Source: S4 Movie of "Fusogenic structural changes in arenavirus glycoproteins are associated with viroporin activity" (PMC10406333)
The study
The authors track single fluorescent virus particles in live cells to study how the Lassa virus (LASV) glycoprotein complex and related glycoproteins affect the viral membrane during entry. The particles are HIV-1 cores carrying the LASV glycoprotein (LASVpp).

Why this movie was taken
To compare the pH outside and inside one LASVpp in a human lung A549 cell. Each particle carries two pH-sensitive proteins that dim as pH falls: pHuji (red fluorescent protein) on the outer virus surface, and Gag-ecliptic pHluorin (EcpH, green) inside. Display colours are not stated; presumably red and green, with overlap yellow. Cells are unlabelled. Particles were bound in the cold, then warmed to 37°C to start entry. Single panel; maximum projection of 4 planes 1.5 µm apart. Methods give 6 s between images, but 253 frames span 42 min (about 10 s each). The printed clock, apparently min:s, runs from 68:00 to 110:00. Scale bar 5 µm.

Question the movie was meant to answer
Does either sensor's signal change while the particle is followed, and if so, when, and how do the two compare?

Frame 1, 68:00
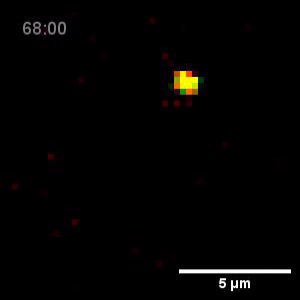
A single LASVpp, an HIV-1 core wrapped in a membrane bearing the Lassa glycoprotein complex, sits on or in an unlabelled A549 cell. In other work, the Lassa glycoprotein binds surface receptors such as α-dystroglycan, the cell takes the virus up, and proton pumps acidify the endosome around it. Low pH then makes the glycoprotein release its receptor, engage LAMP1 and drive fusion, which frees the core into the near-neutral cytosol.

The two sensors report either side of the viral membrane: pHuji reads the surrounding fluid, and EcpH reads the virus interior. If the compartment acidifies, pHuji should dim. EcpH should stay bright while the membrane holds protons out, and dim if the membrane lets them through. A fusion pore to the cytosol could later restore an acidified interior toward neutral.

At 68:00 both sensors shine strongly from the same compact spot, so the particle is intact enough to keep its surface and core markers together, and neither side appears strongly acidic. The particle is therefore probably still at the cell surface or in a compartment not yet much acidified; without a cell marker, these cannot be told apart. The spot's centre looks saturated, so a modest early dimming could go unseen.

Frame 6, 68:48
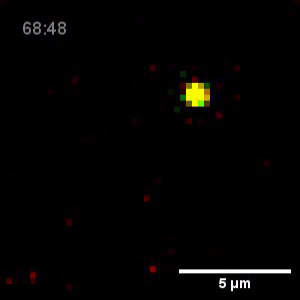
The particle still shows no sign of acidification on either side of its membrane: pHuji and EcpH both stay bright and move as one spot. The viral membrane has therefore faced no clear acid challenge yet, and bright EcpH does not yet show that it can keep protons out. Because the spot's centre remains saturated, a mild pH drop could still be hidden.

The LASVpp moves about 0.7 µm in 48 s, with nearly half of that in the first 12 s and smaller steps afterward. This pace is far slower than sustained motor-driven endosome transport, which in other cells often approaches a micrometre per second. The particle is probably drifting with receptors in the plasma membrane or jostling inside a loosely tethered vesicle, though movement of the cell itself could contribute. The slight shifts between the two signals at the spot's edge flicker from frame to frame and do not indicate that surface and core are separating.

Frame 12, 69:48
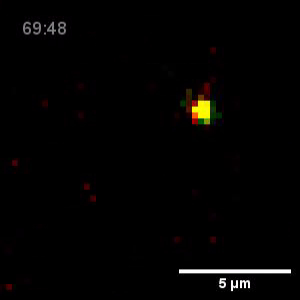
Neither side of the viral membrane shows a clear acid shift yet: pHuji and EcpH both remain bright in the same particle. The strongly lit area is somewhat smaller than a minute ago, but it shrank by 69:12 and partly recovered by 69:24, and both sensors are affected together. That fits small changes in focus or signal noise better than acidification of the surrounding fluid alone, although a mild pH drop is still not excluded.

The LASVpp travels roughly 0.8 µm, hardly moving at first and covering most of the distance in the last 24 s, in a fairly consistent direction. Its fastest step averages only about 0.03 µm/s, so lateral drift with receptors, slow cell movement or a vesicle edging along the cytoskeleton are all possible; the motion does not show that the virus has been internalised. The uneven fringe of pHuji and EcpH changes sides between frames, probably because of noise or motion between exposures, so it gives no evidence that the core has left its envelope.

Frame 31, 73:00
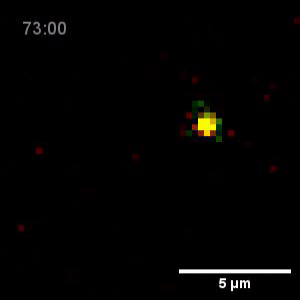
The LASVpp still shows no clear pH drop outside or inside: five minutes into the recording, pHuji and EcpH both remain bright together. EcpH leads at the particle's edge only at isolated moments such as 71:12, while from 71:24 to 71:48 pHuji leads instead, the opposite of what early acidification outside the virus would do. The overall balance of the two sensors stays the same through 73:00, so these swings are flicker. With no visible acid challenge, the steady EcpH signal still says nothing about how well the viral membrane blocks protons.

The particle creeps about 0.7 µm in just over three minutes, in small steps of 0.25 µm or less and nearly pausing around 72:00 to 72:24. The faster travel just before 69:48 therefore did not develop into a sustained run. The virus is probably tethered, either to receptors on the cell surface or inside a confined, near-neutral vesicle; slow movement of the cell itself could also contribute.

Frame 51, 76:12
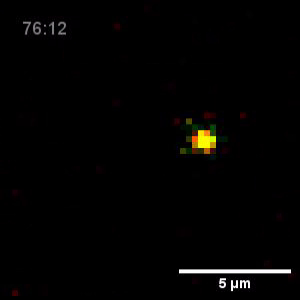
The surroundings of the LASVpp still show no clear acidification eight minutes into tracking: pHuji and EcpH both stay bright in one spot. From other work, pHuji loses much of its signal between neutral pH and about 6, so a virus in a strongly acidic endosome should have lost most of its pHuji signal by now, even allowing for the saturated centre. The particle is therefore probably still on the cell surface or in a near-neutral, early compartment. Slightly stronger EcpH at the edge from 73:24 to 75:00 gives way to more pHuji by 75:48 and 76:12, opposite to what progressive external acidification would produce, so it is best read as flicker.

The particle creeps another 0.7 µm or so, mostly between 74:00 and 75:00, nearly stops until 75:48, then edges onward. These starts and pauses in much the same direction fit a tethered virus carried by slow membrane, vesicle or whole-cell movement, which an unlabelled cell cannot separate.

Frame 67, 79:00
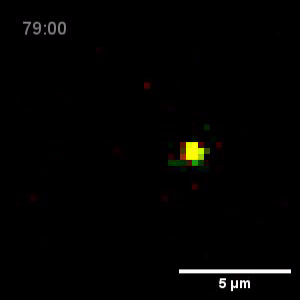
Eleven minutes into tracking, the LASVpp still has no visible acid challenge: pHuji and EcpH both stay bright in the same compact spot. The saturated core keeps about the same size throughout, while the excess of one sensor or the other at its edge changes place from frame to frame. The surrounding fluid therefore probably remains near neutral, and the steady EcpH cannot yet tell a proton-tight viral membrane from one that simply has no pH gradient to resist. Surface and core markers also stay together, so nothing suggests that the particle has come apart.

The particle again covers only about 0.7 µm. It creeps until about 77:36, nearly stops until 78:24, then shifts about 0.25 µm in a somewhat different direction by 79:00. That stop-and-turn pattern fits a virus held loosely at the cell surface or in a confined vesicle better than sustained motor-driven transport, but it does not show whether uptake has occurred.

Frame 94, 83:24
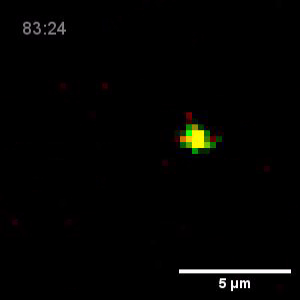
The LASVpp still faces no clear acid challenge, because the change under way is a gain of EcpH and not a loss of pHuji. From about 79:36 to 82:00 EcpH strengthens by roughly 40%, while pHuji stays about as strong as before, and the EcpH-rich rim seen at 82:00, 82:36 and 83:24 follows from that. Acidification outside a proton-tight viral membrane would instead have weakened pHuji and left EcpH alone. The shift lasts to 83:24, so it is more than frame-to-frame flicker. The particle may have moved in depth relative to the imaged planes, affecting the two sensors unequally, or its interior may have become slightly more alkaline; nothing here separates these guesses.

The particle stays almost in place until about 81:12, then creeps roughly 0.6 µm, with about half of that in the last 48 s. At under 0.01 µm/s, this slow restart still fits a tethered virus carried by membrane, a confined vesicle or the cell itself, and does not mark uptake. Surface and core markers remain together, with no sign of core release.

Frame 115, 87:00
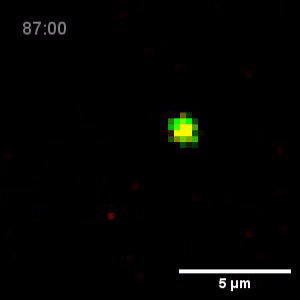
The outside of the LASVpp shows no progressive acidification: the EcpH-rich rim established by 82:00 simply persists. EcpH outweighs pHuji around most of the particle's edge throughout, including 84:36, 85:12, 86:12 and 87:00, but the balance between the two sensors hardly changes over these minutes. EcpH remains about 40% brighter than it was before 79:30, and pHuji is only about a tenth weaker than in the previous few minutes. Slow pHuji bleaching or very mild acidification around the virus could account for that small loss; accumulating protons should have tilted the balance further and further. Saturation at the centre hides small changes.

The particle creeps about 0.7 µm in a fairly constant direction, nearly pausing between 85:12 and 85:48. Its average of roughly 0.003 µm/s matches the earlier slow drift, so motion offers no independent sign of uptake or entry into a transported endosome.

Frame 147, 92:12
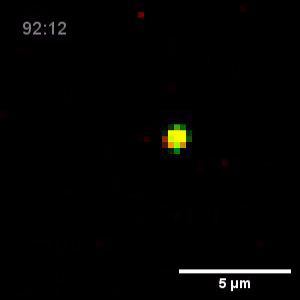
The fluid around the LASVpp probably remains near neutral, since pHuji keeps nearly the same strength for another five minutes. The EcpH-rich rim lasts until about 91:00, still prominent at 88:48 and 90:24, so it was a stable state and not passing flicker. By 92:12 it thins and pHuji-rich edges appear, but because EcpH has slipped by about a fifth and not because pHuji has gained. A slight drop in interior pH could dim EcpH, yet protons reaching the interior from an acid vesicle should first have dimmed pHuji, so a small change in depth is the likelier reason. Without an acid challenge, EcpH still cannot test whether the viral membrane holds protons out.

The particle shifts only about 0.5 µm in five minutes, turning gradually from about 89:36. This is even slower than before and fits a virus still tethered at the surface or in a confined, near-neutral vesicle. More than 24 minutes into tracking, it shows no sign of having entered a strongly acidic endosome or lost its core.

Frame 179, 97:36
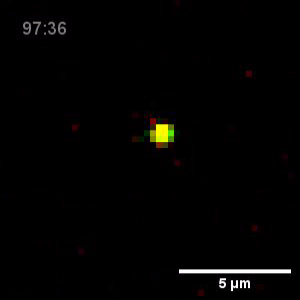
The LASVpp shows no selective acid shift outside its membrane, but both of its sensors dim together. From about 93:00 pHuji is roughly a sixth weaker and EcpH roughly a quarter weaker than over the previous five minutes, and EcpH stays low to 97:36 while pHuji begins to recover at 97:12. A compartment turning acid around an intact particle should hit pHuji first and hardest, so a shared loss led by EcpH fits a particle sitting slightly out of the best-focused planes better than acidification. EcpH still outweighs pHuji around much of the centre at 96:48, while pHuji is again visible at several edges by 97:36.

The motion is less steady than before. The particle moves about 0.4 µm sideways by 94:00, returns by 95:00, shifts another 0.35 µm by 95:48, then slows, ending only about 0.7 µm from its start. This back-and-forth suggests jostling on a loose tether, perhaps inside a vesicle, but membrane or cell movement could do the same. It does not show uptake, and the markers stay together, with no sign of core release.

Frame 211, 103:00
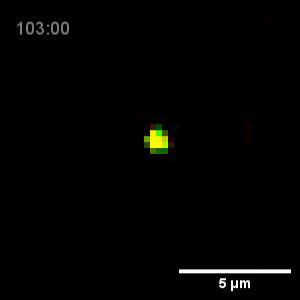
The LASVpp still shows no decisive acid shift on either side of its membrane 35 minutes into tracking. EcpH recovers by about a quarter at 98:00 to 98:36 and stays high for most of the interval, while pHuji holds nearly steady, so the EcpH-rich edge from 98:24 to 102:12 again comes from EcpH gain and not pHuji loss. That return shows the shared dimming before 97:36 was reversible, with no lasting damage to the virus interior. Since the recording began, pHuji has faded by about a third, slowly and without a step, which gradual bleaching explains more simply than acidification. The rim thins by 103:00 as EcpH slips a little, with pHuji unchanged.

The particle barely moves until 99:24, then jostles, with one step of about 0.4 µm at 100:24, and ends only about 0.35 µm from its start. It is probably more confined than before, by a surface tether or a small vesicle, but uptake remains unproven. Surface and core markers stay together, with no sign of core release.

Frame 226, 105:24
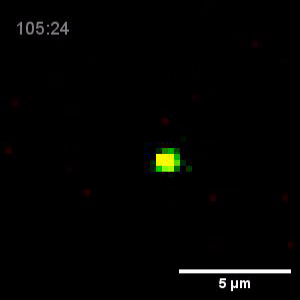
The LASVpp still shows no decisive acid shift. EcpH outweighs pHuji around most of its edge through the interval and nearly all of it at 105:24, but the balance of the two sensors is the same as it has been since 98:00, so the rim does not mean that protons are newly accumulating outside. pHuji stays strong at the saturated centre and shows in parts of the edge at 103:48 and 104:36. EcpH shows no loss, giving no sign that protons have reached the virus interior.

What does change is movement: after the confined jostling before 103:00, the particle travels about 1 µm in a fairly constant direction, with nearly half of it in the last 24 s. The tether has probably loosened, or a vesicle or the cell itself is carrying the virus. At about 0.03 µm/s even this fastest step is far slower than sustained motor transport, so it does not prove uptake. Surface and core markers travel together, with no sign of core release.

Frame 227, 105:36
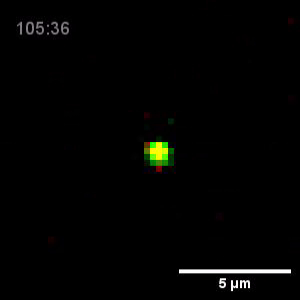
The fluid around the LASVpp has not measurably acidified in this step. The area where pHuji is strongest narrows to a small cross at the particle's centre, but the particle's overall pHuji signal is unchanged, and EcpH stays bright over an area about as large as before. pHuji has therefore only been spread differently, as blur from movement or the earlier flicker would do. Protons building up outside the viral membrane should have taken pHuji away.

The movement that quickened just before 105:24 becomes faster still but turns back: the particle travels about 0.5 µm in 12 s, roughly 0.04 µm/s, almost directly opposite to its last step. Drift with receptors in one direction would not reverse like this. A vesicle being pulled back and forth along the cytoskeleton is a reasonable guess, though a particle swinging on a loosened surface tether would also fit. Surface and core markers still travel together, with no sign of core release.

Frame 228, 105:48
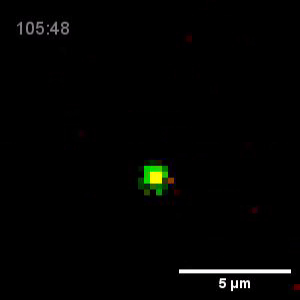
The LASVpp makes its fastest movement so far, about 1.1 µm in 12 s (roughly 0.1 µm/s), turning well away from its previous heading. Steps that lengthen four times in a row while changing direction make drift with surface receptors or slow cell movement less likely. The virus is probably inside a vesicle being pulled to and fro along the cytoskeleton, where short motor-driven runs could average out to this speed. Nothing marks the vesicle or the cell, however, so a jolt of the whole cell cannot be excluded.

The fluid around the virus could be starting to acidify: strong pHuji shrinks from the central cross to a block of four pixels, and overall pHuji falls by about a quarter, while EcpH shows no clear drop. That is what protons accumulating outside a membrane that excludes them would do. But pHuji was nearly this low for a moment at 100:24 and then recovered, and a fast-moving particle is blurred, so one frame is only a hint. pHuji sits slightly to one side of EcpH, across the direction of travel, and both remain in the same spot, so core and envelope have not visibly parted.

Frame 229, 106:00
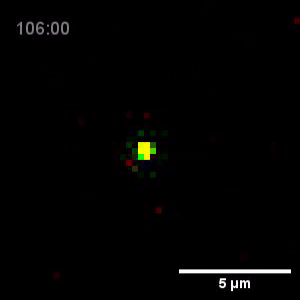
The pattern of the last step, pHuji falling while EcpH holds, does not continue. Strong pHuji goes from four pixels to about five with its overall signal unchanged, while EcpH falls overall by roughly a third, leaving a compact bright centre that nearly matches the pHuji. If real, this could mean that protons are now reaching the virus interior, with EcpH dimming as the viral membrane becomes permeable. But one step is no more than a hint: the centre stays saturated in EcpH, a brief change in depth would also dim it, and EcpH may have looked broader before simply because the particle moved during its exposure.

The LASVpp keeps up its speed, about 1.3 µm in 12 s (roughly 0.1 µm/s), but runs almost straight back along its last step. Fast movement with a reversal fits a vesicle switching between opposing motors, which is a guess without a vesicle marker. Surface and core markers still travel together.

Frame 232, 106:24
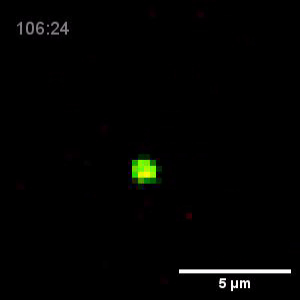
The fluid around the LASVpp may now be acidifying while the virus interior stays near neutral, but the loss is not yet beyond the earlier variation. pHuji still saturates a small central cross at 106:12, whereas by 106:24 its centre has weakened and stays strong in only two or three pixels. Its overall signal has slipped only slightly, so part of this is pHuji spread over more of the particle by movement. EcpH recovers and is bright over a wider area than at 106:00, so the possible interior acidification I raised then no longer holds. Defocus would have weakened both sensors, and bleaching would not be so abrupt. Protons collecting in a vesicle lumen around a viral membrane that still excludes them would look like this, but the loss must persist to count as an onset.

The particle slows to about 0.3 µm in the first 12 s, then covers roughly 0.65 µm in the next, in a similar direction. Such uneven runs fit a vesicle pulled along the cytoskeleton, and acidification would strengthen the case for uptake. Surface and core markers still travel together.

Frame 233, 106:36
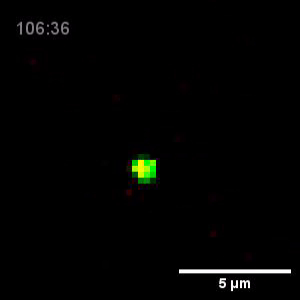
The fluid around the LASVpp looks slightly more acidic than 12 s ago, and pHuji's decline has not reversed. pHuji is now uneven: it is strong again in a column of about three pixels on one side, while much of the opposite side shows almost only EcpH. Overall, however, it slips to about two-thirds of its level before 105:36, lower than at any earlier time. The drop from 106:24 is small, so continued loss is still needed. EcpH remains bright over nearly the same area, with a few weaker pixels at the edge, giving no sign that protons have reached the virus interior. Since the particle is almost still, movement blur cannot explain the low pHuji here.

The particle stops almost completely after its runs. If a vesicle is carrying it, the vesicle has probably paused or detached from its track. The sideways offset of pHuji from EcpH is under a pixel or so (about 0.25 µm), and could come from noise or brief jostling between exposures, so it does not show surface and core separating.

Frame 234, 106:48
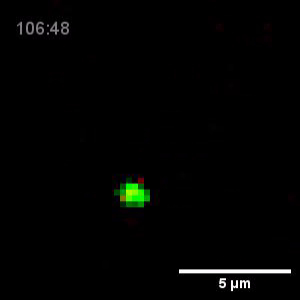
The fluid around the LASVpp is now probably acidifying in earnest. pHuji no longer saturates any of the particle's centre and remains moderate in only three or four pixels, while EcpH stays bright over nearly the same area. This deepens the loss seen at 106:24, so the partial recovery at 106:36 looks like a brief fluctuation within an overall decline. Because only the outer sensor weakens, and too quickly for gradual bleaching, protons are most likely being pumped into a vesicle lumen around the virus while its membrane still keeps them out. EcpH is at last facing an acid challenge, and so far the interior holds near neutral.

The pause also ends: the particle moves about 1.3 µm in 12 s (roughly 0.1 µm/s), which fits an endosome resuming transport. An isolated pHuji-rich pixel on the trailing side is probably noise or motion between exposures, not shed envelope; surface and core markers otherwise remain together.

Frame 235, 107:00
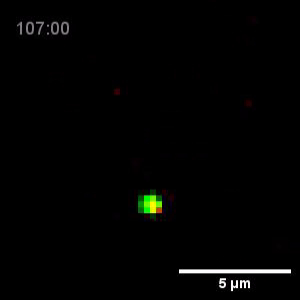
The fluid around the LASVpp stays acidified but has not acidified further in these 12 s. pHuji partly recovers, again shining strongly in two pixels, where at 106:48 it was only moderate. Its overall signal is nevertheless little more than half of what it was before 105:36, and lower than at any time before 106:48, so this is a fluctuation within the decline. Uneven lumen pH or noise from a moving particle could produce it.

EcpH remains bright at the centre while its dimmer edge shrinks, an overall loss of about a quarter. Slight interior acidification could do that, but so could less motion blur or a small focus change, and a dip at 106:00 recovered, so this does not show protons crossing the viral membrane.

The particle moves another 0.95 µm or so (about 0.08 µm/s) at a sharp angle to its previous run, consistent with continued vesicle transport. The remaining pHuji lies toward the direction of travel, as movement between the two exposures could produce, so it gives no evidence that surface and core are separating.

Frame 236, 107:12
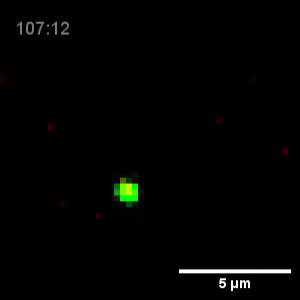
The fluid around the LASVpp again looks more acidic than the virus interior. pHuji drops below saturation everywhere and stays only moderate in about four pixels, much as at 106:48, while EcpH is bright over a full block of about nine pixels, somewhat more than at 107:00. The brief pHuji recovery at 107:00 therefore did not last, and the repeated low readings favour a lumen that is acidifying unevenly around a membrane that still excludes protons. The wider EcpH also argues against the slight interior acidification considered at 107:00. Fluctuation remains large, so a further, lasting fall in pHuji is still needed.

The particle moves about 1.2 µm in 12 s (roughly 0.1 µm/s), apparently turning back on its earlier heading. A reversal fits a vesicle switching between opposing motors, probably on microtubules. The pHuji offset flips to the new leading side, which supports motion between exposures rather than surface and core separating.

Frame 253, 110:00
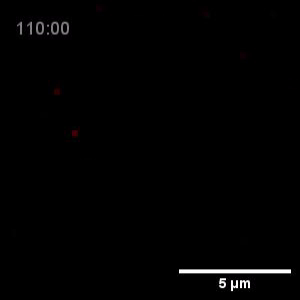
The fluid around the LASVpp now acidifies decisively, and the virus interior probably follows within about half a minute. By 107:24 pHuji is almost gone, while EcpH, though starting to weaken, still saturates about half its former area. EcpH then shrinks again at 107:36, leaves only two or three pixels at 107:48 and one faint one at 108:00, and neither sensor returns by 110:00. Protons outside have therefore most likely outrun those inside, with the membrane holding them back only briefly.

The simplest explanation is that the viral membrane became permeable to protons inside an acidic endosome; in other work the interior of LASVpp acidifies before fusion, probably because the glycoprotein changes shape (PMC9410554). EcpH escaping through a fusion pore or a ruptured membrane could also erase the signal, as could the particle leaving the imaged planes, although its staggered loss makes defocus alone less likely. No EcpH recovery reports return to neutral cytosol, so fusion is not shown.

The particle slows to steps of 0.3 µm and 0.2 µm by 107:36, but its last EcpH then jumps about 1.2 µm by 107:48, so its vesicle was probably still being transported as the signal vanished.

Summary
A LASVpp must enter an acidifying compartment before low pH can trigger its glycoprotein; pHuji reports the fluid outside the viral membrane and EcpH the interior. From 68:00 to about 105:24, both sensors stay bright together while the particle creeps, pauses and jostles. It was probably tethered at the surface or in a near-neutral vesicle, which the unlabelled cell cannot distinguish. pHuji fades by about a third over these 37 minutes, probably by bleaching, while EcpH rises and falls in slow steps (up near 80:00–82:00, down near 92:00, up near 98:00) that do not look like acidification. From 105:24 the particle moves back and forth at up to 0.1 µm/s, probably inside a vesicle on the cytoskeleton. pHuji begins to fall at about 106:24–106:36 and is at about 40% by 106:48, while EcpH stays bright. pHuji is almost gone by 107:24, when EcpH starts its final fall; EcpH is nearly gone by 107:48 and absent by 108:12. Neither returns by 110:00. The simplest reading is acidification around the virus, followed by acidification inside it as protons crossed its membrane. Core release into neutral cytosol was not seen.

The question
Yes, both signals change, pHuji first: it reaches half its earlier level at about 106:48, and EcpH does so at about 107:30, some 40 s later. A simple difference between the sensors probably does not create this order. pHuji has the higher pKa (7.7), but superecliptic pHluorin, a close relative of EcpH, has a pKa of 7.2 and responds more steeply (PMC7930027), so at equal pH it should dim about as much as pHuji or more. In the companion IAVpp movie with the same sensors, pHuji disappears near 23:50 while EcpH remains visible, though unsteady, for about 6 minutes. Losing EcpH is therefore not an automatic result of entering an acidic endosome, and its loss here fits a LASVpp membrane that became permeable. Limits remain: saturation hides early losses, and escape of EcpH or the particle leaving the imaged planes could explain the final disappearance.

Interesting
1. The particle speeds up about a minute before pHuji declines, and the companion IAVpp particle also speeds up about a minute before its pHuji loss. Transport may deliver the virus to an acidifying endosome, or both may mark endosome maturation. I am confident of the order but not of a causal link, from two particles. Test: track many particles with Rab5 and Rab7 markers, with and without nocodazole.

2. The virus stays near neutral for over 37 minutes of tracking, then both sensors disappear within about 2 minutes. A slow uptake step, or a vesicle slow to acidify, could set the delay. The delay is clear; its cause is unknown. Test: add a membrane-impermeant acid buffer or quencher to tell surface particles from internal ones, and block proton pumps with bafilomycin.

3. EcpH does not recover in the roughly 2 minutes after it disappears. This is too short to exclude later fusion: in the companion LASVpp movie, fusion follows interior acidification by about 13 minutes, and in avian DF-1 cells the average lag was about 8 to 18 minutes (PMC9410554). The virus may stay acidified, fuse later, or have lost its EcpH. Confidence is low. Test: add a pH-insensitive core marker, then neutralise with ammonium chloride; returning EcpH would show it was quenched rather than lost.

